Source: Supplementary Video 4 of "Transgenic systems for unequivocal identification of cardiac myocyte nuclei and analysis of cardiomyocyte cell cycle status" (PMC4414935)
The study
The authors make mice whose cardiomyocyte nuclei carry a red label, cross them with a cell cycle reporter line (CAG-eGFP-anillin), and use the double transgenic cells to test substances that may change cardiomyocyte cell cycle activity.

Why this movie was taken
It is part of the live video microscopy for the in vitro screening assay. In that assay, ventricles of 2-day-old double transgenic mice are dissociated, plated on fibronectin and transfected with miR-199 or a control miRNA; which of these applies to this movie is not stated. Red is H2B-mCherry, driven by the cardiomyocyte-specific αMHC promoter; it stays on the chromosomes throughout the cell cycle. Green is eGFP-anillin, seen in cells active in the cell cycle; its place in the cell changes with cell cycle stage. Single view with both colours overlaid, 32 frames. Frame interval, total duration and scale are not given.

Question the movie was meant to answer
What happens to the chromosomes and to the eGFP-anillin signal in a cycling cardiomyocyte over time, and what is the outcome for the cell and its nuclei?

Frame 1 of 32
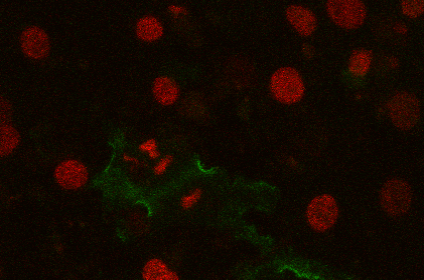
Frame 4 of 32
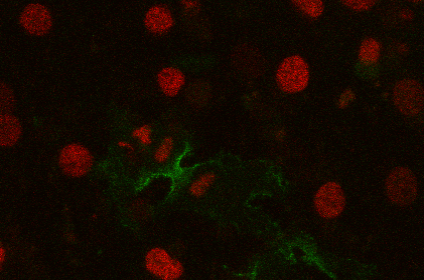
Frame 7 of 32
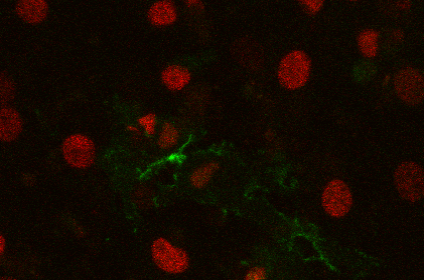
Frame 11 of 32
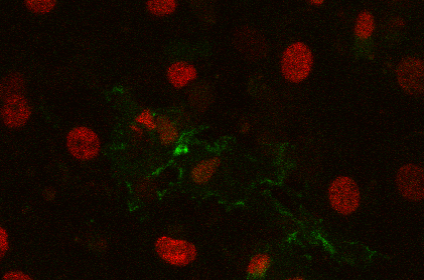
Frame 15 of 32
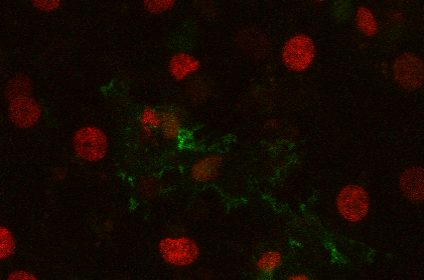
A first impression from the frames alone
Condensed chromatin persists beside a daughter nucleus that decondenses, apparently within one anillin-outlined territory. Frames: both anaphase plates become diffuse oval nuclei by about frames 7 to 11, while the lobed mass stays compact, bright and ragged to frame 32. It gains no visible anillin and moves with its neighbouring nucleus. Knowledge: mitotic exit lowers Cdk1 activity throughout a shared cytoplasm, so chromosomes in one cell normally decondense together, although lagging chromatin can form abnormal micronuclei. Inference: it is either not in that cytoplasm (an overlapping or engulfed dying myocyte) or is chromatin unable to rebuild a working envelope. Division of a myocyte with an extra, unincorporated nucleus would bear on how polyploid or binucleated cardiomyocytes re-enter mitosis.

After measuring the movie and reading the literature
Clumped chromatin persists beside a dividing heart-cell nucleus
In one newborn mouse heart muscle cell, both sister nuclei unpack after mitosis while a ragged lump of chromatin next to one of them stays tightly packed for the whole movie; it is most likely the remains of a dying cell lying against or inside the dividing cell, but this was not tested.

What cannot be tested comes first: there is one focal plane, no membrane label, no death marker and no frame before anaphase. The observation can be checked; its cause can only be inferred. It is one mass in one cell.

In frame 1 a neonatal mouse cardiomyocyte is in anaphase. Beside its upper plate lie a lobed mass and a thin strip carrying the myocyte histone label. Two of two plates then swell into smooth oval nuclei: peak red falls by about half, D2 grows from 263 to 449 px, and anillin roughly doubles. The mass does none of this. Its brightness goes from 153 to 168, its area from 207 to 201 px, and its green stays at 13 to 18. The sisters' summed red is steady, so bleaching and focus are excluded as causes. The first reader saw this correctly.

Does the mass belong to that cell? It lies inside the anillin outline in projection and is as sharp as the plates, so it is at their level. That argues against a body well above the cell. But nuclei of other cells are equally sharp, and after drift removal the mass moves as closely with one of them (0.61) as with its sister nucleus (0.63). A pocket beside it, poor in anillin and faintly red, might be the body of an engulfed cell. A control spoils this: an ordinary out-of-focus nucleus looks the same.

I still favour an ordinary account: the pyknotic remains of another myocyte, against or inside the dividing one (about 74%). The mass is ragged and in two pieces from the start, and holds more histone signal than a sister plate but less than the neighbours measured. Against it, the mass does not shrink, fragment or lose signal in 32 frames. Chromatin of the cell's own, missegregated (14%) or a dead second nucleus (8%), remains possible.

Neither of the other two mitosis movies has such a mass. The paper cites this movie only as binucleation, and Fig. 8 shows clean pairs. The sisters move apart to 56 px and return to 39 px, in keeping with that label. The DOC supplement could not be opened. The nearest paper opened reports engulfment of dead cells by normal tissue cells, with similar structures in infarcted heart; engulfed cells within dividing hosts are known in brain and epithelial lines. What is left as new is one live example in a cardiomyocyte. A z-stack with a membrane dye, lamin and caspase stains would decide.

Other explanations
1. Missegregated chromatin of the dividing cell (failed third plate, or a large lagging group) that could not rebuild an envelope: about 14%. For: beside an anaphase plate in frame 1, same plane, green level and edge sharpness as the plates, and a third cortical anillin streak at the left in frame 1. Against: more red than either sister plate; the plates look bipolar; the streak fades without ingressing; established knowledge that even micronuclei with poor import usually lose mitotic compaction. Untested: lamin, centromeres.
2. A second nucleus of the same myocyte, condensed or dead before mitosis: about 8%. For: within the outline, in the plate plane, binucleate myocytes are common. Against: no footage before frame 1; one nucleus dying while its partner divides would be exceptional.
3. A separate living mitotic cell arrested nearby: about 3%. Against: no rounded anillin-positive outline, no progress in 32 frames.
4. Imaging artefact (bleaching, focus, splicing, saturation): under 1%.

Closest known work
Nearest: PMC6695441 (opened): normal tissue cells, including non-myocytic rat heart cells, engulf dead cells, and cell-in-cell-like structures occur in human infarct border myocardium. Same: possible dead cell within a cardiac cell. Differs: the host is not followed through division.
PMC9816111 (opened): small engulfed cells persist inside dividing mouse cortical progenitors, live imaged, with abnormal cytokinesis. Differs: Pals1 mutant tissue; inner cells not found apoptotic.
PMC5505699 (opened): mitosis-linked entosis, inner cell death and host multinucleation. Differs: epithelial and cancer lines.
PMC11727271 (opened): same double transgenic line, midbody scoring; no such mass in the passages found.
PMC8605325 and PMC6051344 (abstracts), PMC7502055 and PMC8880351 (abstracts): micronuclei; dividing human stem-cell cardiomyocytes.
What is left as new: a live record, in one cardiomyocyte, of compact chromatin unchanged beside a sister nucleus that decondenses.

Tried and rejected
Bleaching, focus and repeated frames as causes. Moving together as proof of one cell: rejected, because after drift removal a nucleus of another cell correlates as well (0.61 against 0.63). The green-poor pocket as evidence of an engulfed or overlying body: downgraded, an out-of-focus nucleus gives the same signature, and it is lost after frame 20. Edge sharpness as proof of a shared cell: nuclei of other cells are equally sharp. Loss of red as a sign of degradation: looked for and not found. Weak green as the reason for no anillin uptake: rejected, adjacent D1 gains green in the same frames. Filter for small bright ragged masses: it finds the mass in 3 of 6 sampled frames of the main movie, so its sensitivity is moderate; in the other two movies it returns only a smooth pair of nuclei in MOESM3, and viewing agrees.

